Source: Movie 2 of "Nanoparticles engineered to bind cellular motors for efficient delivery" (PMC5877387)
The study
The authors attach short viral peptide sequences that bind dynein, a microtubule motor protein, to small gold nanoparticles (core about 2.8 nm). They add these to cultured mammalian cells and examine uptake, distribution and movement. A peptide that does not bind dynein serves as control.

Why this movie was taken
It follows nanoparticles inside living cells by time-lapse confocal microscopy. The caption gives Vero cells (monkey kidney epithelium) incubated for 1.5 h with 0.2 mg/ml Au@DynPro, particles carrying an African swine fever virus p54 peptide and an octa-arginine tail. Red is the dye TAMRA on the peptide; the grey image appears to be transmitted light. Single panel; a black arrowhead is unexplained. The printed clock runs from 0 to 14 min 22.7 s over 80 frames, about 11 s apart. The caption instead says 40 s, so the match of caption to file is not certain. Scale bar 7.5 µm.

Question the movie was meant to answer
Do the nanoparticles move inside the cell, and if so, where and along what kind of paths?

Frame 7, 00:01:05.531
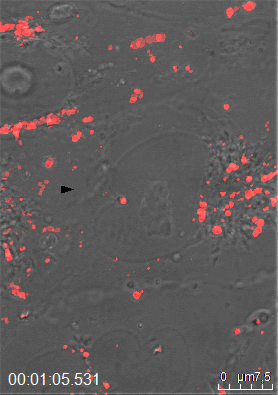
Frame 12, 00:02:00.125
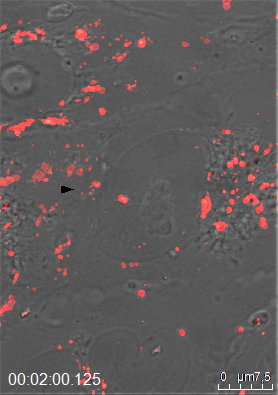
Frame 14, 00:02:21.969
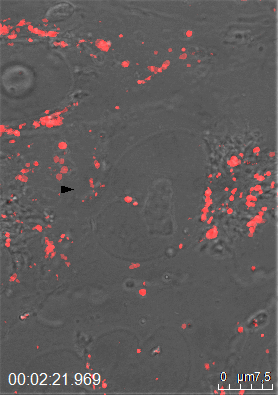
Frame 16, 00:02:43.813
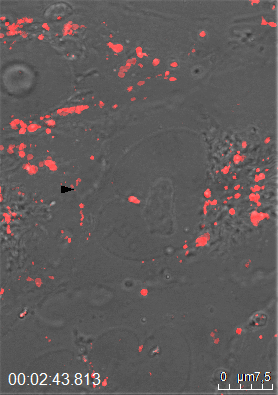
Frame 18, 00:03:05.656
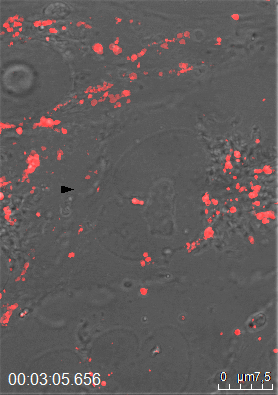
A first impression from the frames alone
Two separate cargo paths over the nucleus both end and park at the nucleolar margin. Seen in frames: the pair from the arrowhead side steps inward over minutes until its leading member stops at the edge of the nucleolus-like body (about frames 41-57). Other bodies step in from the lower rim (about frames 33-36), and one then sits at the opposite lower corner of the same body until about frame 61. Both move along narrow lines and then stall for minutes, while most cytoplasmic cargo turns over within seconds. In several frames (about 41-57) a thin line in transmitted light appears to lie along the first path. Established knowledge: nuclei can have deep envelope grooves or tunnels that hold cytoplasm and cytoskeleton, may end near nucleoli, and have been reported to hold late endosomes. Inference: these endosomes may be entering a nuclear groove or invagination instead of passing over a smooth nucleus. The irregular 'nucleolus' could itself be partly an envelope fold. Two bodies are few, so chance projection is a serious alternative.

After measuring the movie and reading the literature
Particle cargo in a nuclear furrow reaching nucleolus
In one nucleus, a pair of nanoparticle-loaded bodies moved inward over several minutes along a furrow in the nuclear outline that ended at the nucleolus, where they stalled and faded; another body stalled elsewhere on the nucleolar edge with no visible furrow.

Many nuclei have inward folds that carry cytoplasm deep inside, sometimes to the nucleolus. The first reader suspected that nanoparticle cargo here travels in such folds. In the one fully visible nucleus, 1 of the 2 claimed paths supports this.

What could not be tested comes first. There is no envelope marker, z-stack, motor block or control movie, and the bodies hide the furrow tip during their approach. The cause of the furrow is therefore open.

Path 1. A pair of red bodies enters from the arrowhead side, advances about 5.3 um between frames 4 and 31 at about 0.018 um/s, and stops at the near edge of the nucleolus. Averaged grey images show the left nuclear outline bending into a notch, and then a line running to the nucleolus. In the last stretch before the nucleolus the line is no stronger than its nulls in frames 1-10 (1.4-1.9 against 1.5-2.6). It is clear in all seven later blocks from frame 46 (3.5-6.8 against 1.0-2.0), including frames 61-80 when the red is lost. Values in between are partly hidden by the bodies. Both nuclear rims lost contrast over the movie while the nucleolus gained it, so the focal plane probably shifted. A groove already there, opened by the cargo or brought into focus, explains the sequence about as well as one dug by the cargo.

One correction: the small leader loses its red near frame 46; the body seen afterwards is the second of the pair, which fades by about frame 62. A refractile spot stays, so loss of red need not mean departure.

Path 2. A body sits at the lower-right nucleolar corner from frame 35 and creeps up the edge until about frame 63. It appears from the right, not the lower rim, in one 2.1 um step, and no furrow leads to it. A third body near this side in frames 1-5 did not park. With 12-24% of the nuclear projection close to the nucleolar edge, two sites do not show targeting. Long stays are equally common in the perinuclear cluster.

Prior knowledge. The source paper reports envelope invaginations and bright-field imprints along paths to the nucleolus (Fig. 5), read as crossing into the nucleus. Late endosomes in invaginations near nucleoli are established; PMC5362417 is nearest. What remains is one time sequence with synthetic cargo. The HIV-1 study leaves open whether microtubules drive such folds. Fast z-stacks with a lamin marker, with and without nocodazole, would decide.

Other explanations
1. A pre-existing groove, opened by the cargo or brought into view by a focal shift (about 45% as the reason for the apparent lengthening). FOR: the opposite trends of nucleolar and rim contrast; halo contamination in frames 11-35. AGAINST: the line is absent in two clean early blocks, when both rims were at or near their clearest; nucleolar contrast changed only about 5% over frames 1-20.
2. Cargo passing above or below the nucleus in a surface crease (about 15-20% for path 1; the leading reading, about 60%, for path 2). FOR: no z data. AGAINST for path 1: the outline itself is notched.
3. Free nucleoplasmic particles leaving an imprint, the authors' 'crossing' reading (about 10%). FOR: the paper's text. AGAINST: the line is continuous with the outline.
4. Chance stalling near the nucleolus. The band within 4-8 px of its edge covers 12-24% of the nuclear projection; two sites cannot establish targeting, and a third body did not park.
5. Overlay artefact: rejected for the line, which is grey, lasts without red and exceeds parallel nulls. Red is display-limited, so fading cannot be quantified.

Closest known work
NEAREST: PMC5362417 (passages read). Rab7 late endosomes in nuclear-envelope invaginations, sometimes with cargo at the tip, often close to nucleoli, seen in live cells, and present without added vesicles. Same arrangement; cargo there is extracellular vesicles. Left as new: synthetic motor-binding cargo, and a minutes-long sequence in which a line becomes visible between the outline and the nucleolus after cargo entry.
PMC10415338 (passages read): HIV-1-laden endosomes promote invaginations, often reaching the nucleolus; whether microtubules drive formation 'remains to be demonstrated'.
PMC13215604 (passages read): HCMV induces invaginations; states that they frequently end at or near the nucleolus.
PMC5877387 (source, opened): invaginations and imprints, read as crossing.
PMC4579783 (opened; only the abstract passage returned): envelope-associated endosomes of limited mobility.
PMC9184739 (passages read): Tat quantum dots reach the nucleolus, no invagination in the passages returned.
PMC8363911, PMC9243388, PMC5547041: search openings only.

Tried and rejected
Box-wide drift correlation near the nucleus failed; local template tracking replaced it. My first use of rising line energy in frames 11-35 as proof of cargo-led lengthening is withdrawn: too few red-free pixels. My first statement that the upper-left rim was unclear in frames 1-4 is withdrawn: measured after tracking it is 3.2 against 1.5 background. Column-threshold tip detection was noisy in frames 1-4. Halo control uninformative. A second furrow was sought and not seen. Origin of body 2 at the lower rim rejected. Nucleus-specific persistence rejected. Global bleaching not supported: red area 3838 px at frame 41, 4951 at frame 73.

